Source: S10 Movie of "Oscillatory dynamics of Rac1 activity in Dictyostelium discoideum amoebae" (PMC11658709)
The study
The authors film the small GTPase Rac1 in its active, GTP-bound form, and its effector DGAP1, in unstimulated vegetative Dictyostelium discoideum amoebae, and build a reaction-diffusion model of their distribution at the cell membrane.

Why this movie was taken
It is one of a set of example movies of cells carrying both probes, used to compare the two signals. The cell is from the AX2 strain and expresses DPAKa(GBD)-DYFP, which binds active Rac1, and mRFP-DGAP1, which labels DGAP1. Each frame is one confocal section about 1 µm thick. The same cell is shown twice: magenta above, green below. The colours are not labelled; following the order in the paper's figure, magenta (top) should be active Rac1 and green (bottom) DGAP1. There are 51 frames, about 1.3 s apart judging from the printed clock, which runs from 0 to 64.5 s. No scale bar is visible in the frames shown.

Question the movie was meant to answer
Where along the cell edge is each of the two signals, does this change over time, and how do the two distributions relate to each other?

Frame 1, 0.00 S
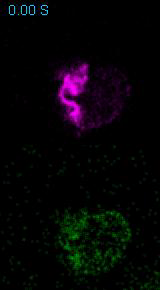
This vegetative Dictyostelium amoeba is already polarised without any external cue: one side of its cortex holds nearly all the detectable active Rac1. Rac1 is a membrane-bound switch that exchange factors load with GTP and GAPs turn off. In other work, Rac1-GTP drives Arp2/3-dependent actin assembly through the Scar/WAVE complex, building protrusions and macropinocytic cups. It also binds DGAP1, an IQGAP-related protein that recruits cortexillins (PMC13299636) and, in migrating cells, was found at the contractile rear (PMC4598863). The same switch can therefore serve opposite ends of the cell, and the movie asks how the two pools share the membrane and whether they move.

The DPAKa(GBD) probe marks a strong, folded band that curves around an indentation, with a broader patch beside it; the rest of the cell is nearly dark. Such folding suggests ruffles or a macropinocytic cup cut by the optical section, though one plane cannot settle this. DGAP1 forms a grainy rim along the opposite, rounded cortex, but it is at least as strong on the Rac1-rich membrane, so this cell does not show a simple Rac1 front and DGAP1 rear. That overlap could be real binding, stacked membrane in the folds, or some YFP bleed-through.

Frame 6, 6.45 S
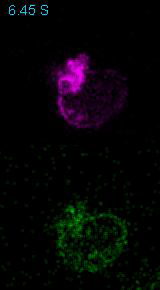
The amoeba is shrinking its front: Rac1 activity fades along the folded side while the neighbouring patch stays strong and becomes the main protrusion. The indentation smooths into a convex arc within about 2.6 s, and the arc's DPAKa(GBD) signal then thins and dims. Probably GAPs now outpace exchange factors there, perhaps because the two domains compete for a limited Rac1 or activator pool. A spot of active Rac1 lies just inside the arc from 1.3 s and fades by the end; it could be membrane internalised from the fold, or a fold remnant crossing this plane. The surviving patch pushes slightly outward and ends with a small dark hollow ringed by active Rac1, possibly a ruffle or cup.

DGAP1 still lines the opposite cortex, but it is brightest in the protrusion, at about 1.4 times the rear rim. It shows no clear gain along the fading arc, so losing active Rac1 has not brought DGAP1 in; instead DGAP1 is most concentrated where active Rac1 persists.

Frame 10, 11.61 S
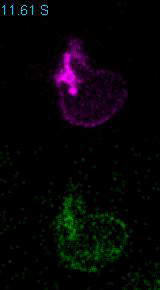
The amoeba is concentrating its Rac1 activity into a narrow, folded membrane structure. The broad DPAKa(GBD) patch thins over about 5 s into a bright seam that runs from the protrusion to a junction and ends in a compact spot inside the cell. This could be cup or ruffle walls coming together, since two apposed membranes would double the signal; no sealed macropinosome is visible. The hollow near the side, which I suggested was a cup, loses active Rac1 on its outer wall, so it may instead be cytoplasm between the cell edge and an inward fold.

The protrusion meanwhile extends steadily, yet its tip and far flank carry only weak probe, so the advancing edge is not the most Rac1-active membrane in this plane. The former folded side fades into a thin rim, and the cortex next to it, toward the rear, gains faint active Rac1 from about 8 s, roughly doubling. Rac1-GTP left over from the collapsed fold may be spreading along the membrane, or low activity may be starting there.

DGAP1 follows the seam at about three times its cytosolic level, clearly more than on the opposite cortex. Diffuse cytosolic probe therefore cannot explain the overlap, but binding, stacked membranes and bleed-through all remain possible.

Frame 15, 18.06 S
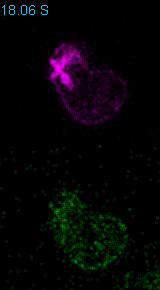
The amoeba stops advancing its extended tip while keeping Rac1 active at the fold behind it. The tip gains DPAKa(GBD) and bends sideways into a hook by 14.19 s; the hook is almost gone about 1.3 s later, and the protrusion broadens into a rounded lobe whose edge has slipped back only about a fifth of the distance it gained earlier. Local Rac1 activation evidently does not guarantee continued extension; the tip may have been a ruffle folding back, or it may have left this plane.

Meanwhile the seam shifts toward the cell's side and becomes an X-shaped junction, with two short arms at the edge, one entering the lobe and one pointing inward. Ruffle or cup walls pressed together at a pinch point could produce this, but no closed vesicle appears. The earlier compact spot merges into the inward arm, so it was more likely the end of an infold than a detached vesicle.

DGAP1 remains on the rounded rear cortex. At the front it follows the fold, brighter than at the rear, until about 17 s, then weakens and looks more diffuse while active Rac1 stays sharply concentrated. This is weak evidence against bleed-through alone, given the noise.

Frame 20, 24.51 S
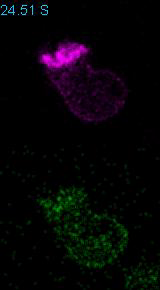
The amoeba is gathering its scattered Rac1 activity into one front cap. The inward arm of the X separates from the junction by 19.35 s, then fades in place and is gone by 24.51 s. It may be a piece of infolded membrane that pinched off and lost Rac1-GTP to GAPs. In other work, new macropinosomes shed their active Rac and actin coat, but no lumen is resolved here, and the fold may simply have left this plane. My view of the arm as an infold still holds, but its connection to the edge was not lasting.

Meanwhile the lobe's weak DPAKa(GBD) signal strengthens and joins the remaining arms in a broad band across the protrusion. One end pushes outward at the side, leaving a shallow notch, perhaps a new ruffle or open cup. The flank behind dims, so the front boundary sharpens.

DGAP1 keeps its rear rim and also fills the cap at a similar or slightly higher level, so gathering active Rac1 in one place has not pushed DGAP1 out of it.

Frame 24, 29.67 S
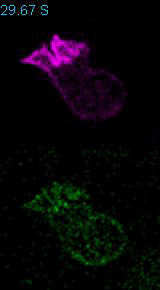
The amoeba is enlarging its front and splitting the single cap into two Rac1-active protrusions. The side projection swells by 25.80 s into a lobe with active Rac1 around a dim centre, then sharpens into a point that keeps advancing. The centre is probably cytoplasm between two active membranes, because the whole lobe extends; a macropinocytic lumen cut in section is the alternative. The earlier notch fills in by 25.80 s, so it was not a lasting cup. The front's total DPAKa(GBD) signal rises by about 40% over these 5 s, so the split comes with a burst of Rac1 activation or of membrane entering this plane.

From 28.38 s a narrow cleft separates the lobe from the main cap, and by 29.67 s the cap pushes out its own point beside it. Competing zones of actin assembly could do this, as could two ruffles folding apart. Active Rac1 stays high along the cleft, so the protrusions are not separated by an inactive zone.

DGAP1 enters both protrusions at an almost unchanged density, so the total amount in the front grows along with active Rac1. It also keeps its rear rim, whose brightest stretch varies between frames. The new protrusions therefore carry DGAP1 with them rather than excluding it.

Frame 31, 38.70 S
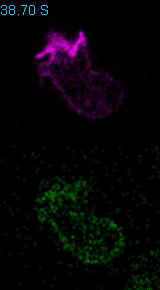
The amoeba is abandoning its side protrusion and keeping Rac1 active in the main cap, so one of its two fronts outlasts the other. The side lobe stops advancing, blunts by 33.54 s, then loses most of its DPAKa(GBD) signal by about 37 s as it draws back. A faint thread trailing from its edge at 37.41 s is probably a retraction fibre. GAPs may be outpacing Rac1 activation there. The cap does not brighten as the lobe fades but loses a little active Rac1 itself, so it is not visibly taking over what the lobe gives up.

The cleft between the fronts rounds into an apparently closed, Rac1-lined hollow around 33.54 s, but by 37.41 s it opens to the outside beneath a bright finger. It was therefore not a sealed macropinosome, at least in this plane. The cap loses its inner boundary and becomes a jagged band, with a sharp spike on its far side, perhaps a ruffle.

DGAP1 stays in the retracting lobe at nearly constant density while active Rac1 there falls by about half. Bleed-through would have faded in step, so it cannot fully explain their overlap. The rear rim persists.

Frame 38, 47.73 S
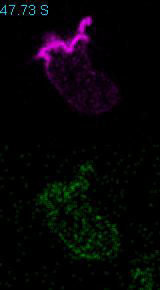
The amoeba finishes absorbing its retracting side lobe and puts its protrusive activity into a thin projection at the far side of the front. The lobe's remnant merges into a smooth flank by 41.28 s, while the spike lengthens from frame to frame and bends at its tip by 47.73 s. It carries high Rac1 activity along its whole length, so sustained local actin assembly probably drives it. A ruffle cut edge-on fits the bend, though a narrow finger is possible.

The cap narrows into a zigzag band as the hazy patch ahead of it shrinks, probably a ruffle folding back or leaving the plane. The V-shaped dip beside the spike persists and could be an open cup, but no closure is visible. The rear edge moves slightly forward. A round space beside the rear cortex, dark for both probes, disappears between about 41 and 44 s; it may be a contractile vacuole discharging, or it may have left this plane.

DGAP1 runs along the spike and zigzag band from 39.99 s, more strongly than along its patchy rear rim, so even a new protrusion gains it. Because it follows the brightest active Rac1 here, some bleed-through remains possible.

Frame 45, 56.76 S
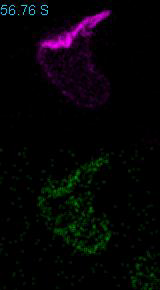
The amoeba is consolidating its front into one nearly straight, Rac1-active ridge while shutting Rac1 down at the opposite corner. The corner's small point rounds off by about 51.6 s, and the DPAKa(GBD) signal wrapping onto the flank fades by 56.76 s, probably because GAPs now outpace activation there. Meanwhile the projection straightens, lengthens and swings outward, continuing the line of the cap. Around 51.6–54 s it seems to hold two strands around a dimmer centre, which favours a ruffle or thin sheet over a single narrow finger.

The V-shaped dip flattens without closing, so a macropinocytic cup there now looks less likely. The rear edge draws forward about twice as far as in the previous interval, consistent with rear contraction, which this movie does not measure.

DGAP1 lines the cap as a distinct strip already at 49.02 s and the whole ridge by 54–57 s, brighter there than at the rear, so a purely cytosolic signal is unlikely, though bleed-through remains possible. It also stays on the fading flank, without clear gain, and on the rear cortex.

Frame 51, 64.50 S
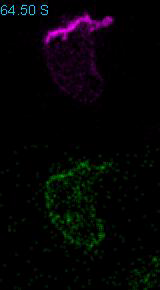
The amoeba advances the middle of its front while the side projection stalls. The Rac1-active ridge bows outward, and the cell body follows as the rear edge continues to draw in and the rear narrows. The projection's tip stops extending from about 59 s and tilts back, so the advancing base shortens its free length. As it stalls, the projection loses about a third of its active Rac1, so falling activation could be what halts it.

From about 62 s the thick, folded part of the cap thins to a narrow band, leaving a short inward spur. Probably a ruffle is flattening into the edge, though the fold may be leaving this plane; no cup closes. A dark space reappears beside the rear cortex from about 58 s, possibly a contractile vacuole refilling.

DGAP1 outlines almost the whole cell by 63–64.5 s, only slightly stronger along the front ridge than on the dim flank and rear, whereas DPAKa(GBD) is far stronger at the front. Bleed-through alone cannot explain that pattern. Over this minute, active Rac1 repeatedly reorganises within one front, and DGAP1 goes with it, staying at least as strong there as on the rear cortex.

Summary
This vegetative amoeba keeps a self-organised front, where active Rac1 is concentrated and DGAP1 is also enriched, and a rounder rear lined by DGAP1 with little active Rac1. In other work, Rac1-GTP drives Scar/WAVE- and Arp2/3-dependent actin assembly, while DGAP1 and cortexillins support the contractile rear cortex (PMC4598863); neither actin nor contraction is imaged here.

At 0 s, active Rac1 fills a folded region. One side fades by about 6 s, and the remaining activity condenses into a seam by 11.61 s. The protrusion stops advancing by about 13 s and its tip forms a brief Rac1-rich hook. By 24.51 s the activity has gathered into a cap, which grows and splits in two by 29.67 s. The side lobe loses active Rac1 by about 37 s and retracts. A new projection then grows until about 59 s, and by 57–64.5 s the front is a nearly continuous ridge with the body following behind it. Local gains and losses of Rac1-GTP, probably through exchange factors and GAPs, could explain this remodelling. No macropinocytic cup visibly closes.

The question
Active Rac1 is strongest at one front, which moves from one side of the cell toward a neighbouring region and changes shape within seconds. DGAP1 lines the rear and flanks, but it is as strong or stronger on the Rac1-rich membrane in every interval: on average about 2.5 times its cytosolic level there and 1.9 times on the rear rim. It enters the lobes as they form (29.67 s) and the new projection (47.73 s). The two signals are therefore largely in phase at the front, with an additional DGAP1 pool at the rear, and not opposed. Two other recordings of cells with the same probes show the opposite: DGAP1 is weaker on Rac1-rich, similarly folded membrane than on the rest of the cortex. So neither stacked membrane nor a large fixed bleed-through would by itself produce this overlap, although brightness scaling may differ between recordings. In the retracting lobe DGAP1 also holds steady while active Rac1 halves. Some bleed-through remains possible, and the noise prevents any judgement of delay; single-label controls and edge profiles from many cells are needed.

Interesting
1. DGAP1 shares the front with active Rac1 here but not in sister cells. The difference might come from the relative amounts of Rac1, DGAP1 and cortexillin, or from the cell's state. In other work DGAP1 was proposed to sequester active Rac1 (PMC13299636), yet protrusion continues here. The co-enrichment is clear; its cause is a guess. Test by varying DGAP1 expression while imaging both probes and cortexillin.

2. A faint rim of active Rac1 appears on the cortex next to the collapsed fold, toward the rear, at about 8–12 s and weakens later. It may be Rac1-GTP spreading along the membrane or weak local activation; the later decline is partly shared by the cytosolic probe. Test with a membrane marker and local photoactivation of Rac1.

3. The side lobe loses active Rac1 while the neighbouring cap keeps it (29.67–38.70 s). The cap does not brighten, which argues against a simple takeover of limited activators and suits an independent switch-off. The sequence is clear; the mechanism is not. Test by optogenetically activating Rac1 in one lobe and measuring the other.

